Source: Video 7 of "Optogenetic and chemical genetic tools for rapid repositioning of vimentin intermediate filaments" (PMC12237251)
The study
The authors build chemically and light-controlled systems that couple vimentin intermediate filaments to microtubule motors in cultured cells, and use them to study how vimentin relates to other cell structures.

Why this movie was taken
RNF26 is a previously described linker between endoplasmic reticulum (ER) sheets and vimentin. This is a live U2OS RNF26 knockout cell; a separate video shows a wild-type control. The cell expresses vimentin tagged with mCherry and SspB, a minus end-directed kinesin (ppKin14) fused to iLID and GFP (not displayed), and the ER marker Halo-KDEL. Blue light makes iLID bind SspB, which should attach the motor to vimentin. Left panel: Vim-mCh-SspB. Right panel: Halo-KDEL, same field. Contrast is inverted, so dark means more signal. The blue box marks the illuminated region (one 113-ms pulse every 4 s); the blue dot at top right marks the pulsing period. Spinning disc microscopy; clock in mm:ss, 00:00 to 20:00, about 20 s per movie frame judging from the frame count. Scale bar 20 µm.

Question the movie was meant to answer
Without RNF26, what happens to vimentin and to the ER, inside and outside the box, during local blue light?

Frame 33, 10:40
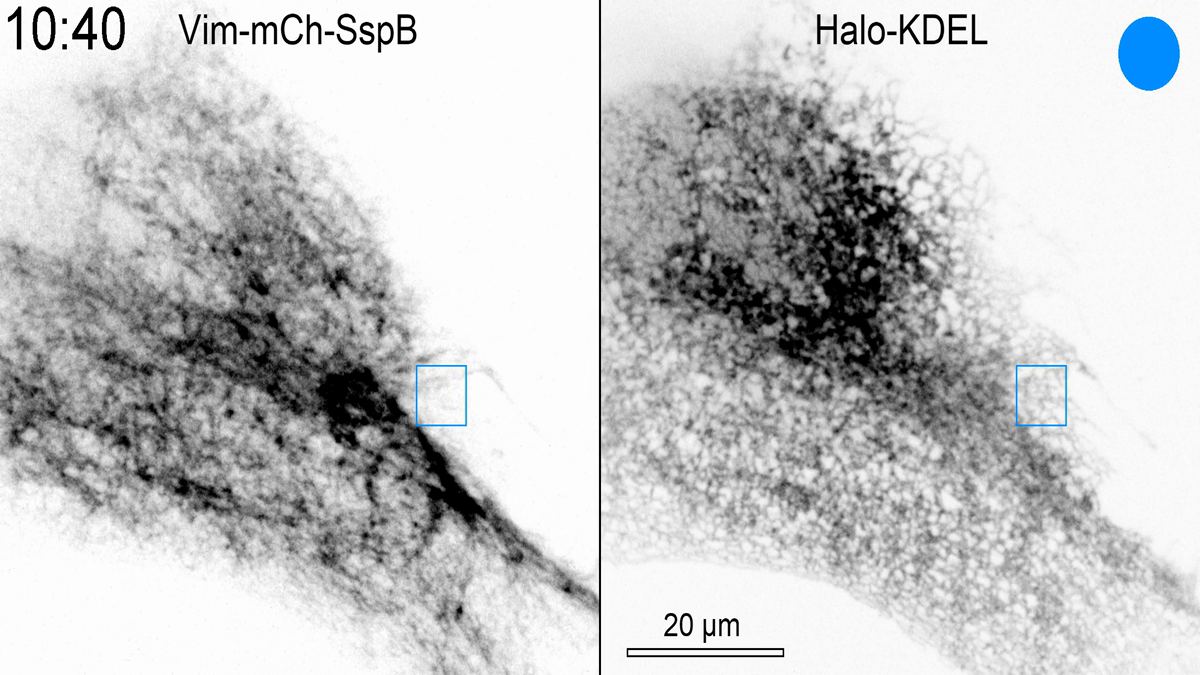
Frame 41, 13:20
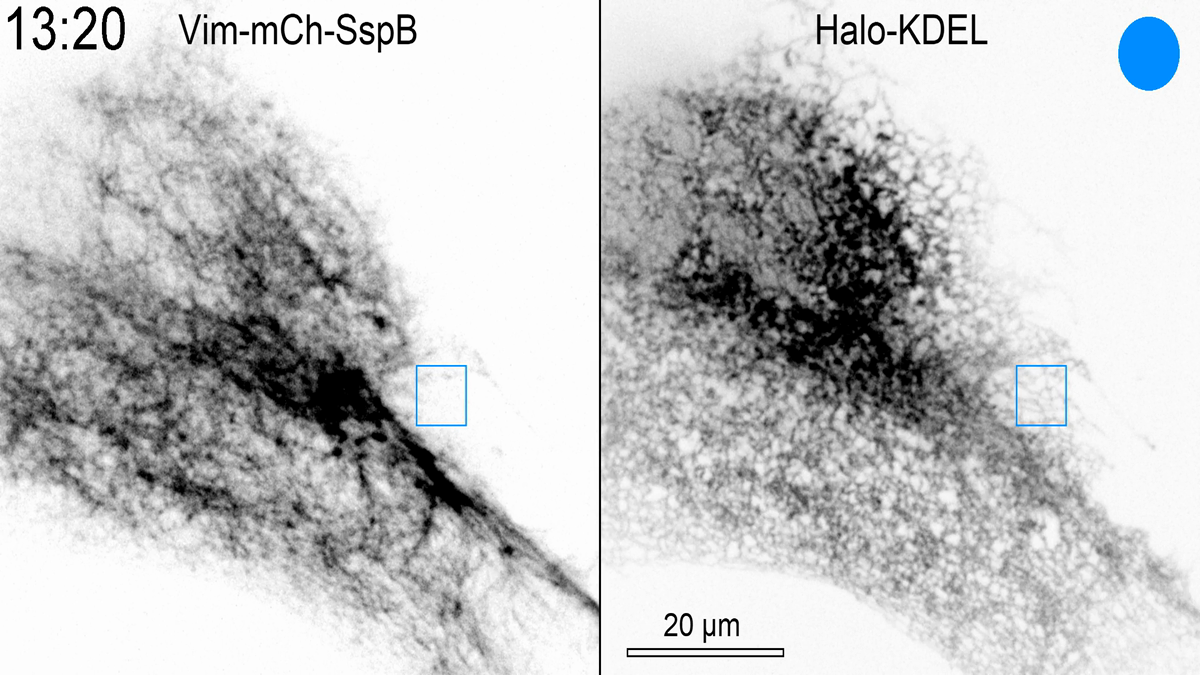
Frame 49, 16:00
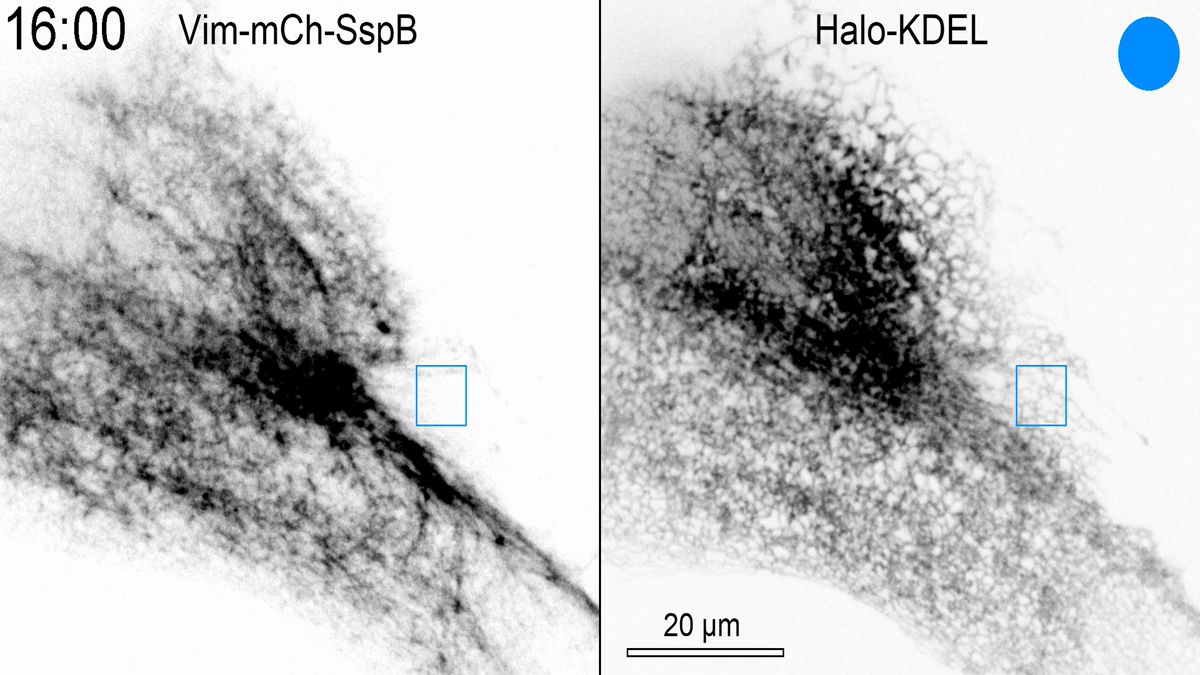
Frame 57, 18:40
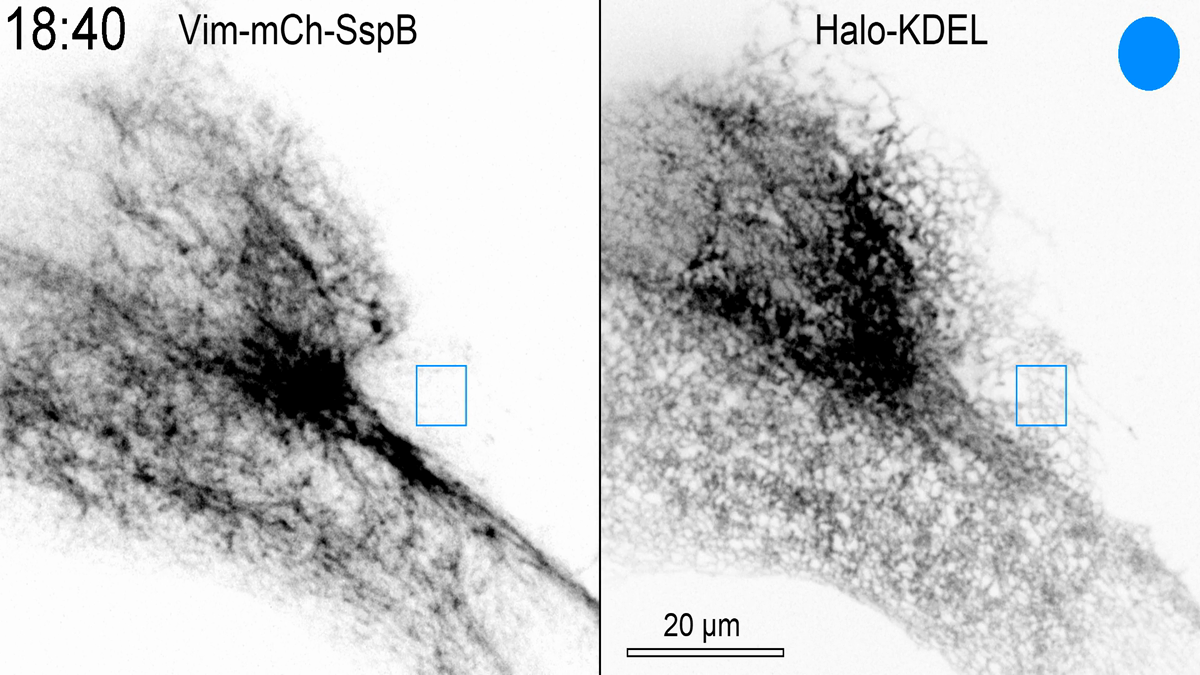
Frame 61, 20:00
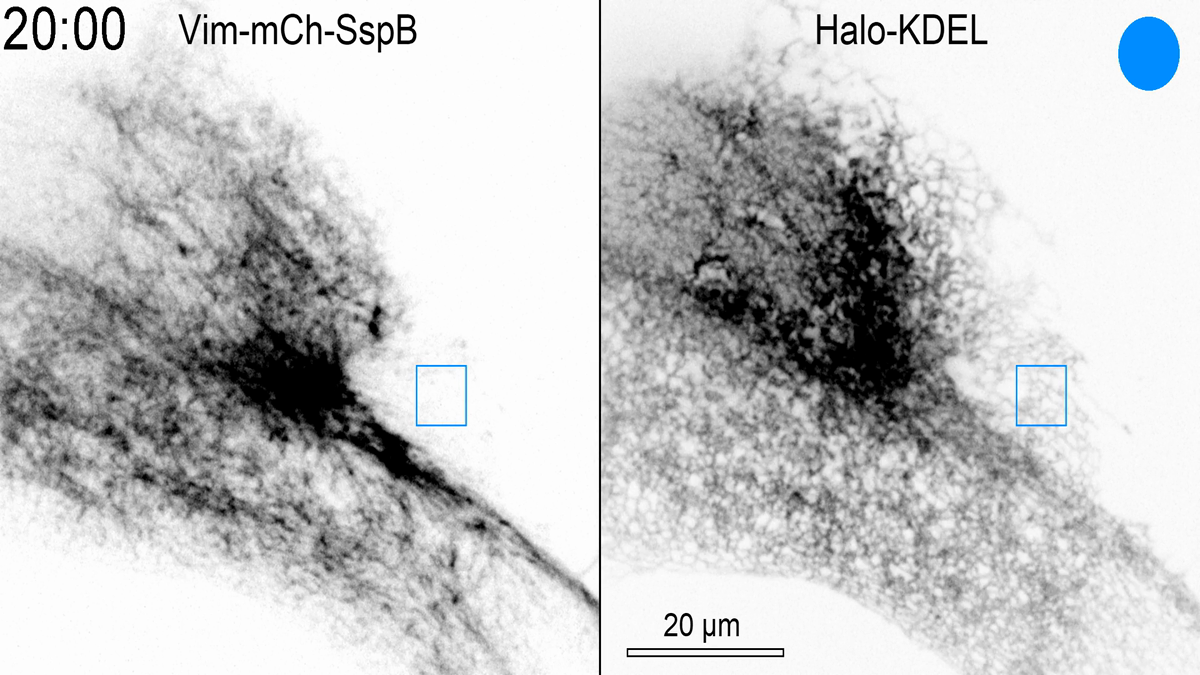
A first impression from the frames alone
The cable shortens near the aggregate and stretches behind its thick part, so it does not behave like a rope towed as one piece. Frames: a dense bead on the cable in the process can be followed from 10:40 to 20:00 and slides toward the aggregate by roughly 5-6 µm, judged by eye. The cable's thick part seems to travel farther, so the stretch between thick part and aggregate shortens while the stretch between bead and thick part lengthens and thins. The bead starts more than 15 µm from the light. Inference: a passive strand under tension should not shorten ahead of a towed mass. Filaments must be fed into the aggregate, or the front stretch contracts actively through bound motors, filament sliding or bundling. The gradient may give a readout of where force is generated. Growth of the aggregate over the front stretch could mimic some shortening.

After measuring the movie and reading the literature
Vimentin cable stretches behind, compacts at the clump
In one cell, the vimentin cable feeding a light-driven clump moves fastest in its middle, so it lengthens by about a tenth towards the cell tip and is squeezed together mainly where it enters the slower clump.

The limits come first. This is one cable in one RNF26 knockout cell, in a compressed and partly clipped movie that shows neither motor nor microtubules. It can show how the cable moves, not where force is made.

The reader saw that the vimentin cable between the process and the clump does not travel as one piece. For this cable that is right. After correcting the sideways squeeze of the frames, I followed the texture along it. From 10:40 to 20:00 the bead moved 5.4-6.0 um, the thick part 7.4 um, and material inside the clump 1.4 um. The thick part outran the process in all four time windows, in vimentin and, separately, in the ER channel. The bead-to-thick stretch lengthened by about 13%. The same estimator recovers a synthetic profile of this shape.

The second half of the title needs narrowing. Shortening is concentrated where the cable crosses into the clump: slowing there is clear in three of four vimentin windows and four of four ER windows. Just outside the edge, the front stretch did not shorten in the first three windows, and extended in one; it shortened only in the last two minutes, in both channels. The edge itself is uncertain by tens of pixels. Inflow of 0.7-0.8 um/min exceeds the edge's advance of about 0.5, so the reader's 'filaments fed into the aggregate' fits better than steady active contraction. The late shortening leaves contraction open.

The wider flow supports a sink. Vimentin on the far side moves towards the clump, against the cable's direction, in all three locally lit cells mapped. Lag of the outer cable is then most simply tethering and drag, which is inference. Drive confined to the light may also contribute, though the speed peak is not fixed at the box.

Against generality, the residual cable in wild-type Video 6 slides almost uniformly into a stationary clump, apart from a possible brief rise near it. With one cell of each genotype and different geometry, no RNF26 effect can be claimed.

The source paper shows the cell in Fig. 8B but measures only intensity in the lit box; Figs. 2 and S2 contain no motion analysis. Motor-driven contraction with a slow centre is known for purified microtubules and kinesins. What remains new is one measured strain profile, shared by vimentin and ER. Imaging ppKin14-GFP and microtubules on more such cables, and cutting on either side of the thick part, would decide the cause.

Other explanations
1) Active contraction of the front stretch by bound motors or filament sliding. For: front shortening in frames 54-59 in both channels, -15% at s=210-250. Against: absent in 3 of 4 windows, and the -15% is material next to the edge at the start (edge about s=253) that then enters. Motor not imaged. About 0.15 as main cause.
2) Drive limited to the light, so material past the box slows. For: speed is highest at s about 190-260, level with the box, in most windows. Against: the peak lies at s=265-285 in frames 41-50 and about 185 in 51-59, so it is not pinned. It can act with the best explanation; about 0.3 that it dominates the slowing (overlapping probability).
3) General cell contraction. Against: lower-left vimentin and ER are still. Below 0.1.
4) Clipping or changing overlap imitates the thick part's travel. True for thresholded edges; the ER channel independently gives the gradient. About 0.05 for the gradient.
5) Rope towed as one piece: rejected for this cable (4 of 4 windows), but close to true for the late WT cable.

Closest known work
PMC11383436 (opened) is the nearest: light-dimerised kinesins contract a microtubule network in vitro, mapped by a bleached grid, speed rising linearly with distance from the centre. Same: motor-driven convergence, slow centre. Different: microtubules, purified, and no outer zone that lags and extends. PMC12237251 (opened; source): same cell, local pulling and ER co-displacement, no strain or speed along a cable. PMC12127793 (not opened, abstract): peripheral vimentin more constrained in lateral motion, compatible with a lagging end. PMC10265653 (not opened, abstract): membrane-bound vimentin elongates under imposed strain in vitro. LEFT AS NEW: a measured strain profile, in vimentin and ER together, along one motor-pulled vimentin cable in one living cell.

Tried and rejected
My earlier statement that speed is flat along the whole front stretch was too strong: it came from pooled frames; window by window the front extends in frames 40-46 and shortens in 54-59. My earlier statement that Videos 5 and 8 are uninformative was also wrong for Video 8, whose lower cell shows two-sided flow. Thresholded edges: clipping-dependent. Blob linking: sparse and scattered, including slow off-cable spots; fastest blobs at s about 240-265. Single-patch tracking: large return errors at the clump. Velocity peak pinned to box or edge: neither holds. Drift and whole-cell contraction: rejected by still regions. Vectors inside the clipped clump of Video 6 and in the magnified inset of Video 5 are not used. Searches 22, 28, 29, 33 and 34 found no strain profile along a motor-pulled vimentin cable.

